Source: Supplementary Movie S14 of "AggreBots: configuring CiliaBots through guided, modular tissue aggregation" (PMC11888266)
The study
The authors grow small ciliated tissues from human airway basal stem cells, with motile cilia on the outer surface. Day-old spheroids of about 500 cells (CiliaBot building blocks, CBBs) are merged in set arrangements and matured for 21–28 days into "AggreBots". CBBs come from non-diseased (ND) cells or from CCDC39-mutant primary ciliary dyskinesia (PCD) cells, whose cilia are immotile.

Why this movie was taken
It is the all-ND four-CBB (diamond design) example in a set comparing all-ND with ND/PCD hybrid AggreBots. One mature AggreBot, free on the flat bottom of a 96-well plate, is filmed by transmitted light without fluorescence. Two panels show the same recording: left, raw; right, with the computed "path-and-extent" overlay. The grey line is the centroid path; green crossed lines are the major and minor axes, drawn every 30 s of recording. Green denotes ND (motile-cilia) regions; red would denote PCD regions. Recorded at 5 frames per second; playback speed is not stated for this movie. No clock or scale bar is visible in the frames supplied.

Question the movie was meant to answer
How do the position and orientation of an all-ND four-CBB AggreBot behave over time?

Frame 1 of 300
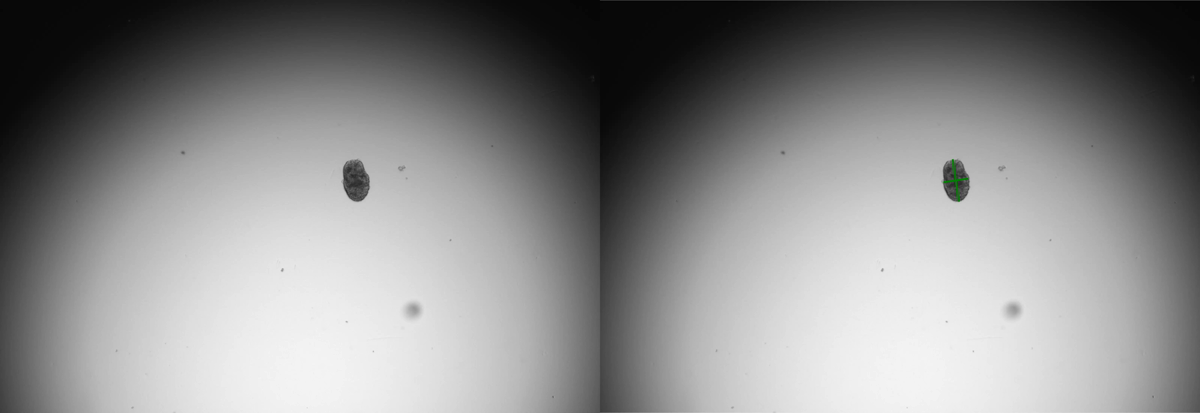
This AggreBot is a small airway epithelium turned outward: four spheroids grown from basal stem cells were merged in a diamond and matured for weeks, so that multiciliated cells face the medium. In healthy airway cells, dynein motors slide the axonemal microtubules past one another. CCDC39 is part of the ruler that sets the 96-nm axonemal repeat and anchors inner dynein arms and their regulators; patients who lack it have stiff, flickering, ineffective cilia (PMC11274998), and this study treats the mutant cilia as immotile. Here all four building blocks are ND, so the whole surface could carry beating cilia. Each ciliated patch pushes fluid one way and the tissue the other; the body's translation and turning depend on how those pushes sum, and on drag near the well floor. The movie asks what net motion arises when no side is deliberately silenced.

At the start, the four spheroids have fused into one compact body, with a smooth, continuous outline. It is longer than wide, with one end narrower, a shallow notch on one flank, probably a trace of the original lobes, and a tiny bump on the other. Its uneven density may reflect varying thickness or internal folds or cavities. Individual cilia are too small to see here, so beating must be inferred from movement. The axes mark only the starting orientation, and no path has yet accumulated.

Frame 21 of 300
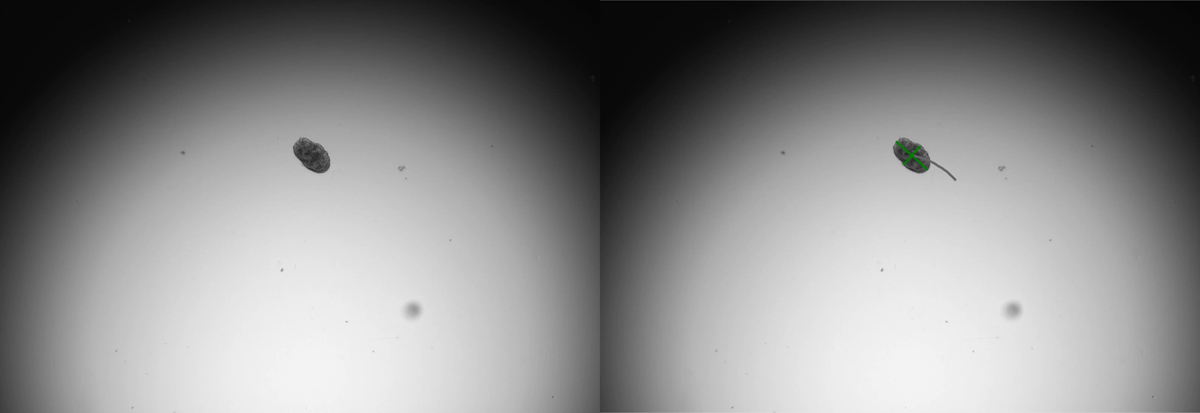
The AggreBot swims and turns at once, so its cilia are producing both a net push and a net torque. It travels a little over one body length at a nearly constant pace, with the narrower end broadly in front. Over the same interval the body rotates counterclockwise by roughly 40°, and its heading bends the same way, leaving a curved path. Settled specks stay put, which rules out stage drift, but a few faint specks, probably suspended, creep broadly one way at about a fifth to a third of its speed, so the medium may flow weakly. Steady motion with no visible change in outline fits continuous ciliary beating on a stiff tissue better than crawling or contraction.

Travel is not straight along the long axis: the body slips about 30° toward the inside of the turn. At this scale viscosity dominates and there is no coasting, so such an offset points to sustained, unequal thrust around the surface. All-ND composition therefore does not make the pushes cancel; probably ciliary coverage or beat direction differs between regions, with asymmetric shape and floor drag contributing.

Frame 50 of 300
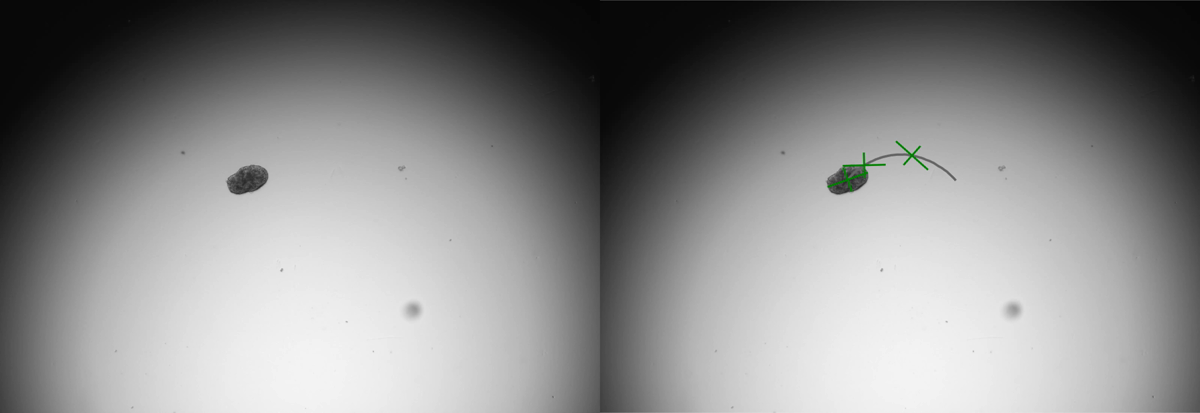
The AggreBot's cilia keep delivering the same push and torque, so it goes on swimming and turning without pause. It travels about 1.7 body lengths and rotates counterclockwise by a further 60–65°, with pace and turning rate close to those of the earlier interval. Its heading turns nearly in step with its body, and the slip toward the inside of the curve persists. That locking suggests the propulsive imbalance is fixed in the tissue: as the body rotates, the thrust direction rotates with it and the path becomes an arc. A steady drift of the medium would instead carry it one way whatever its orientation.

The lobed outline and dark internal patches turn together, with no clear rolling, so probably the same ciliated regions keep facing the floor. If successive axis marks are 30 s apart, the turn is roughly 1.5° per second. At that rate the arc would close into a loop a few body lengths across, provided ciliary output and floor contact stay unchanged.

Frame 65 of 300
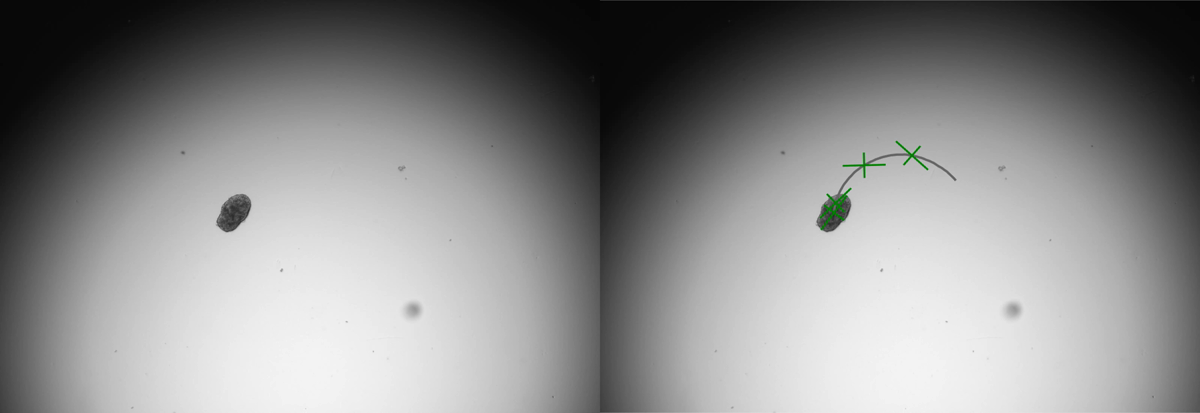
The AggreBot's cilia still supply a nearly undiminished push and torque, and the arc tightens into neither a spin nor a straight run. Over this interval the body covers about 0.8 body lengths at an even pace and rotates counterclockwise by roughly 32°, close to the earlier rates per frame. Its heading has swung to nearly perpendicular to where it pointed at the top of the arc, yet its speed is only 2–3% lower. A strong background current or a steeply tilted floor should have sped it up in one direction and slowed it in another, so most of the drive comes from the tissue itself.

The narrower end leads, and travel stays angled about 30° off the long axis, toward the inside of the turn. A small projection at that end keeps its place on the outline, so there is still no sign of rolling. With the body now turned about 135° since the start, the loop predicted earlier is taking shape, about three body lengths across.

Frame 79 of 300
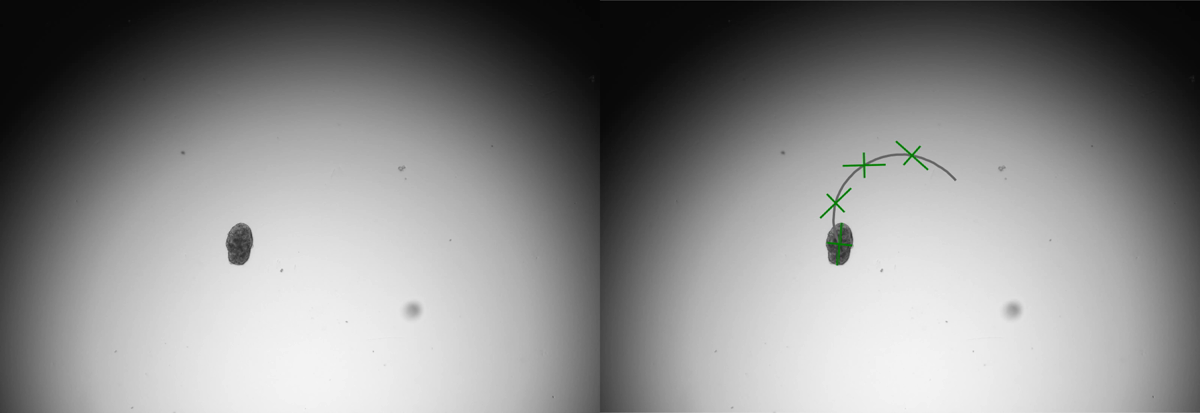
The AggreBot's cilia have now carried it through nearly half a turn without faltering: it has rotated roughly 165° since the start and swims broadly opposite to its first heading. Over this interval it covers about 0.7 body lengths and turns a further 30° counterclockwise. Its turning rate is unchanged, while its pace has slipped to about 6% below the opening value. Nearly equal speed in nearly opposite directions shows that any uniform current is weak beside ciliary propulsion, although the small slowdown leaves room for one.

The heading swings from straight along the side of the loop to curving back inward, still ahead of the long axis by about 30–35°. The notched flank and narrow end keep their places, so the ciliated surface probably still meets the floor the same way. A counterclockwise turn could arise if cilia on the outer flank push backward more strongly than those on the inner one, but obliquely beating cilia on the underside could supply the same torque; this view cannot separate them.

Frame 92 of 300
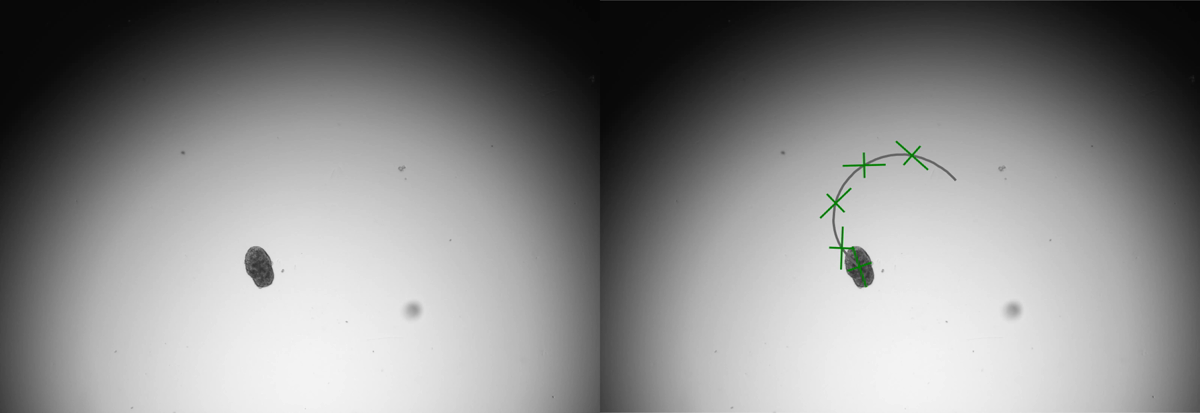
The AggreBot's cilia keep up the same torque but a slightly weaker net push, carrying the body past half a turn onto the return side of its loop. It moves about 0.7 body lengths and rotates a further 25–30° counterclockwise, for roughly 190° in total, with no pause or burst. The narrower end still leads, and travel stays about 35° off the long axis toward the inside of the curve.

The accumulated path is close to a circle about three body lengths across, but it has tightened: the opening arc would close at about 3.2 body lengths and the later arc at about 2.7. The timed steps have shortened one after another, the latest by about 10% from the first, while rotation per step stays near 42°. Less push at the same torque would tighten the path this way, whether from slightly weaker or less aligned beating, more floor drag, or a weak current opposing this heading.

A speck just ahead of the body stays almost still as the tissue nears it. It probably rests on or near the floor, so its stillness says little about ciliary flow.

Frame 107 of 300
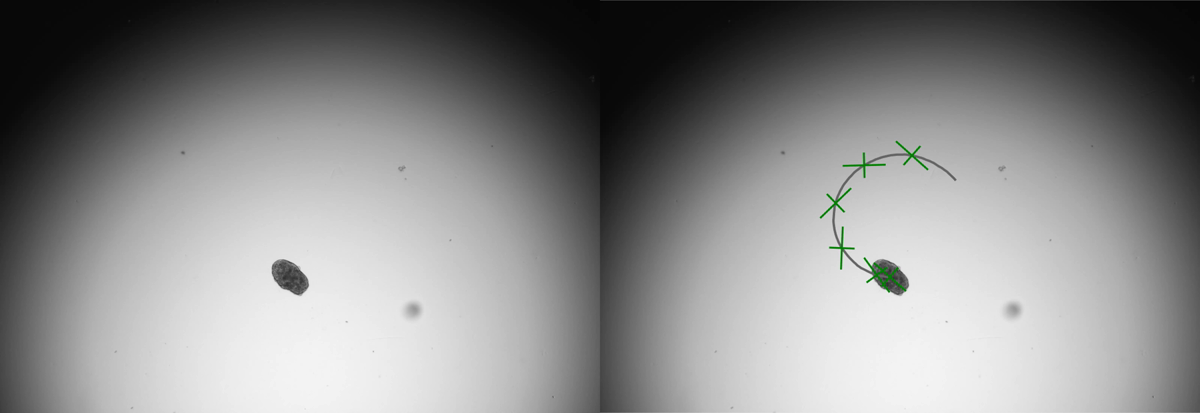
The AggreBot's cilia go on delivering steady torque, and the tissue now swims along the far side of its loop, opposite where the arc began to crest. It covers about 0.75 body lengths and rotates a further 30° counterclockwise, roughly 220° in total, with its heading about 35° toward the inside of the turn from the long axis. Its net push is at its lowest so far: the fifth axis mark follows the shortest step, about 12% below the first, while the turn per step is unchanged.

The inner flank reaches the small speck about 146 s into the recording, without a pause or jolt, and the speck disappears against or beneath the tissue. The slowdown had begun well before this contact, so the speck did not start it. The small bump on the same flank was there before contact and is a feature of the tissue or something already attached, not the captured speck. In the last few frames the path runs unusually straight while the body keeps rotating, so the tissue is briefly slipping outward from its arc.

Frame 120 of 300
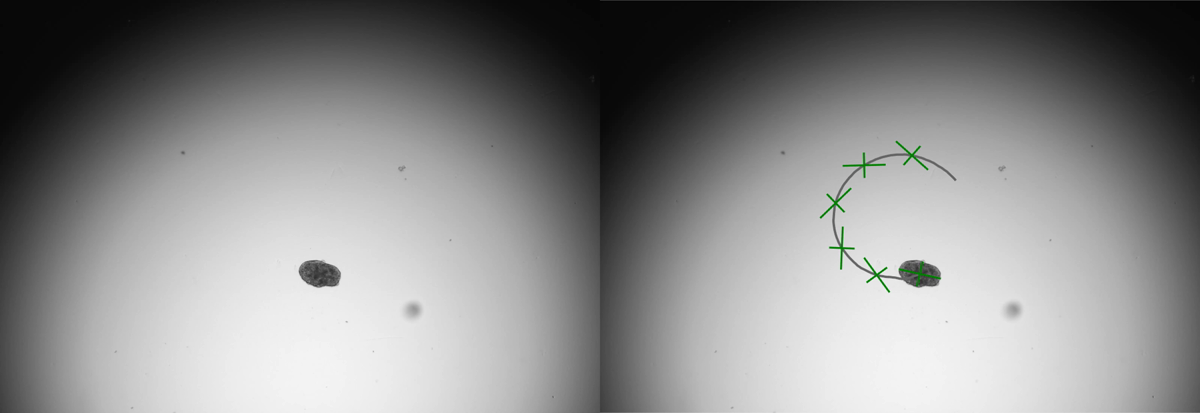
The AggreBot's cilia keep turning it evenly, but its path makes the sharpest bend so far. After the short straight run, the heading swings inward at about 3° per frame, half as fast again as usual, and then settles, while the body itself rotates at its normal rate. The tissue therefore slipped sideways outward and came back, by only about 4% of a body length, with no change in torque. The slip came 10–25 s after contact with the speck, as the rear of the body was passing over the speck's original site, so a catch on it or a change in floor contact is a reasonable guess; timing alone cannot show it.

Over the interval the body covers about 0.7 body lengths and rotates a further 29° counterclockwise, for about 250° in total, and its heading lies 30–38° inside the long axis. It has passed the far point of its loop and curves back toward the side where it started.

The speck's original site is now uncovered and empty, so the tissue has probably picked it up or is pushing it along beneath. Mucus or cilia could be holding it, although this view shows neither.

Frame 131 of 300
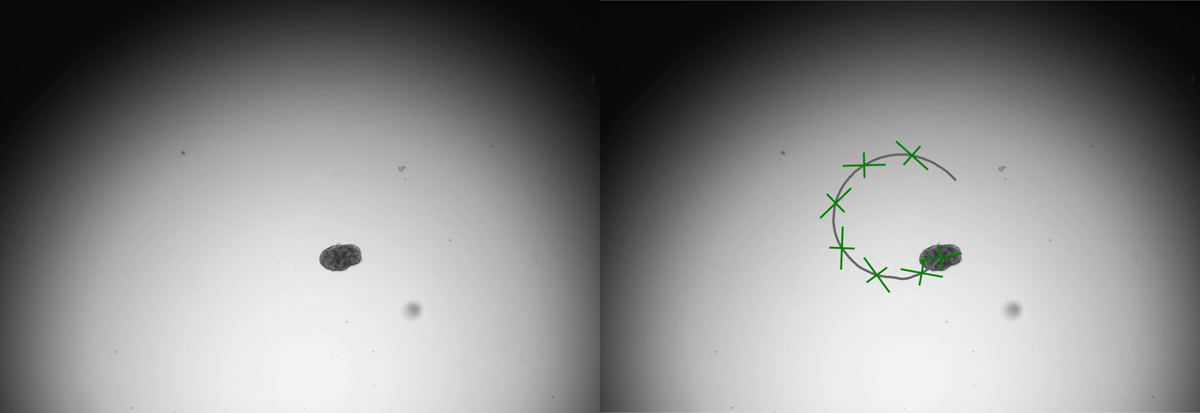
The AggreBot's cilia keep driving it along the same inward curve, and it now heads back toward the side where it began. It moves about 0.6 body lengths and rotates a further 22° or so counterclockwise, roughly 270° in total. Its heading turns with it but lies nearly 40° inside the long axis, the widest slip so far, with the narrower end still leading. There is no pause or burst after the sideways slip.

The sixth axis mark falls at 180 s. The last two timed steps are about 10% shorter than the first two, while the rotation per step is about 40–43° throughout. Within this interval, however, the pace per frame has climbed back to about its opening value. The loss of net push on the far side was therefore temporary. A brief fall in beating or extra floor drag could explain it, and so could a weak current, which would slow one heading and widen the slip on another.

The inner-flank bump keeps its place, as a fixed feature of the tissue should.

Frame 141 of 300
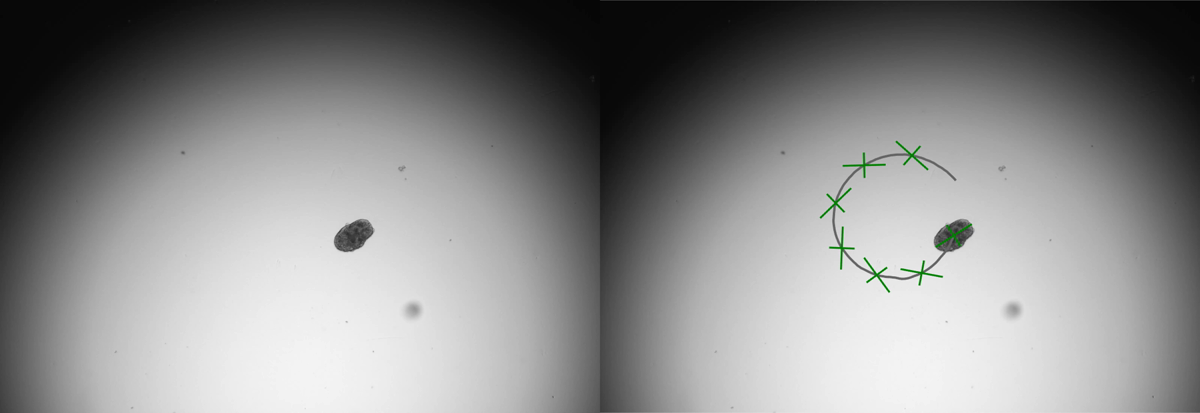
The AggreBot's cilia still supply a steady push and torque, carrying the tissue into the last part of its first loop. It travels about 0.6 body lengths and rotates a further 23° or so counterclockwise, roughly 295° in total, and its heading lies about 38° inside the long axis, near the widest slip yet.

The body has already covered slightly more ground since the sixth axis mark than separates the last few marks, at or just above the opening pace, which is further evidence against a lasting loss of net push. The path nevertheless runs a little inside the circle set by its first half, because the slower stretch on the far side tightened the curve.

The outer-flank notch and inner-flank bump turn with the body, so there is still no sign of rolling. The captured speck is not visible anywhere along the outline, so it is probably beneath or on top of the tissue; the recovered pace shows that any drag it adds is small.

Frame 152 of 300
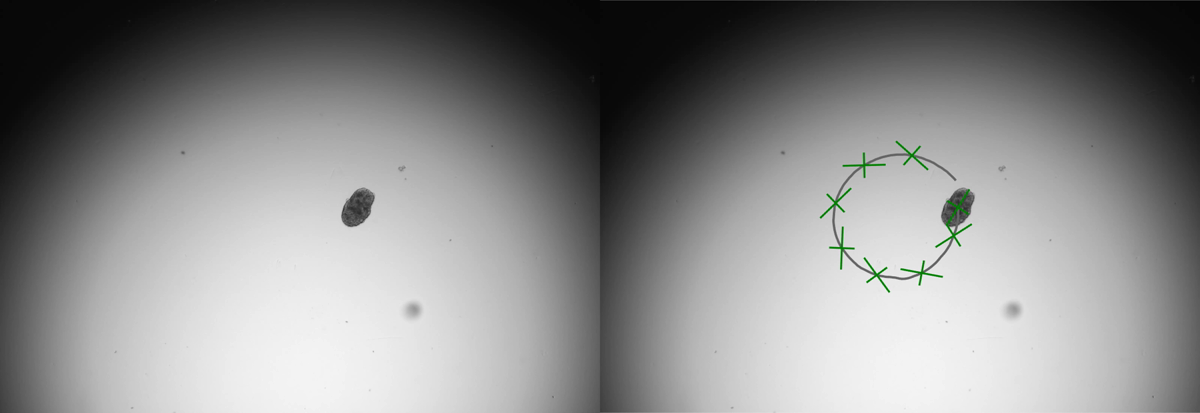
The AggreBot's cilia are still pushing and turning it steadily, and the tissue has nearly closed its first loop. It moves about 0.65 body lengths and rotates a further 25° counterclockwise, roughly 320° in total, with the narrower end leading and the heading about 36° inside the long axis.

The seventh axis mark sits about as far from the sixth as the earliest marks do from each other, and the pace is now about 5% above its opening value, so the shorter steps on the far side were not a lasting loss of thrust. A brief dip in ciliary output could explain them, as could uneven floor drag or a weak current or slope. The slip angle also changed with heading, widening from about 30° to nearly 40° on this side of the loop, which a weak drift would produce; a second loop that repeated the pattern would favour the surroundings.

The body now lies little more than half a body length from its starting point and is on course to pass very near. The inner-flank bump still rides with the tissue.

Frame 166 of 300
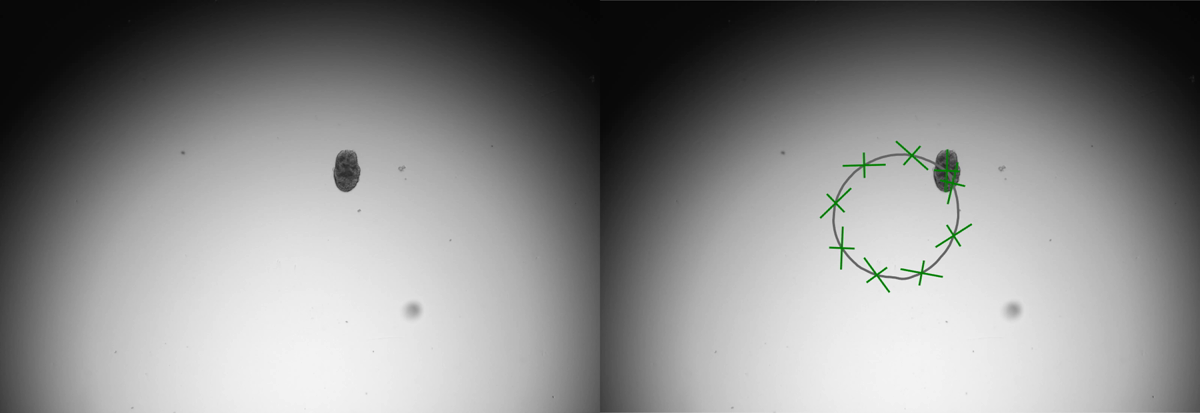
The AggreBot's cilia have now carried it once around its loop, with the push strengthening as it closes. The body moves about 0.9 body lengths and rotates a further 30° counterclockwise, for roughly 350° in total, at a pace some 10% above the opening one. At the eighth axis mark, 240 s, it is back within about a tenth of a body length of its start, but its orientation is still about 22° short of a full turn. A swimmer with constant curvature and no drift would then still have been about half a body length away. The coincidence of position therefore reflects the tightened far side of the loop, or a weak drift, added to a propulsive imbalance fixed in the body.

A speck emerges from the rear of the outer flank at about 233 s and then stays almost still as the tissue leaves. The spot was empty earlier, so this is probably the speck met on the far side, carried about 2.2 body lengths over nearly 90 s and released. It entered at the inner flank and left at the rear of the outer one, so it probably passed beneath or over the body. Swimming does not visibly change as it separates, and the inner-flank bump stays where it has always been.

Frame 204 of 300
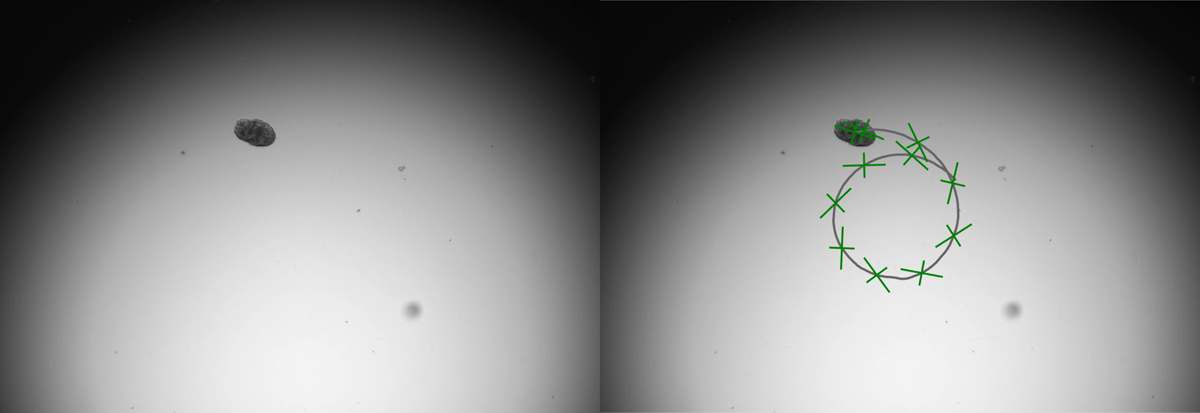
The cilia keep driving the AggreBot at the faster pace reached as the first loop closed, and its second loop departs from its first. The tissue travels about 2.4 body lengths, some 10% faster than on the same headings before, and rotates a further 78° counterclockwise, close to the earlier rate per frame. Its narrower end leads, with the heading roughly 28–31° inside the long axis, so the wide slip of the return side has narrowed again. Around the crest, its path runs about half a body length outside the previous pass.

The two passes split just after sharing nearly the same position, with the second heading more outward, because at 240 s the body was still about 22° short of a full turn. In a body-fixed swimmer, that shortfall alone would swing the next arc outward; more push at similar torque also widens it. The rest of the loop should help separate these. The speck left behind stays still, although it may be resting on the floor. Faint specks, probably suspended, still creep one way at about a tenth of the tissue's speed, which shows some slow flow in the well.

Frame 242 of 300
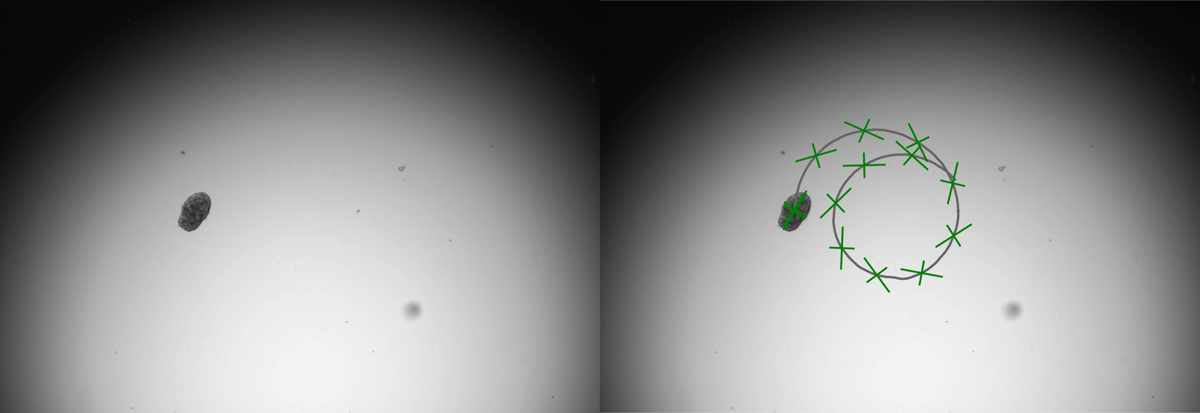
The AggreBot's cilia are now moving it faster while turning it slightly more slowly, so the second loop is opening wider than the first. The body travels about 2.4 body lengths and rotates roughly 73° counterclockwise, narrower end leading and heading still about 28–31° inside the long axis. It swims some 15–20% faster than on the same headings before and turns about 10% more slowly, and the path now lies about 0.9 body lengths outside the first pass.

An orientation shortfall alone would swing an arc of the same size, so it cannot explain the wider curve. Net push has probably risen relative to torque, through stronger or better-aligned beating or a change in floor drag. A slow drift of the medium could mimic part of this, but a slowdown on the return leg would be needed for it to be the main cause. A speck about a third of a body length from the passing tissue does not move, although it may be stuck to the floor. The outline and the small projection at the leading end still show no rolling.

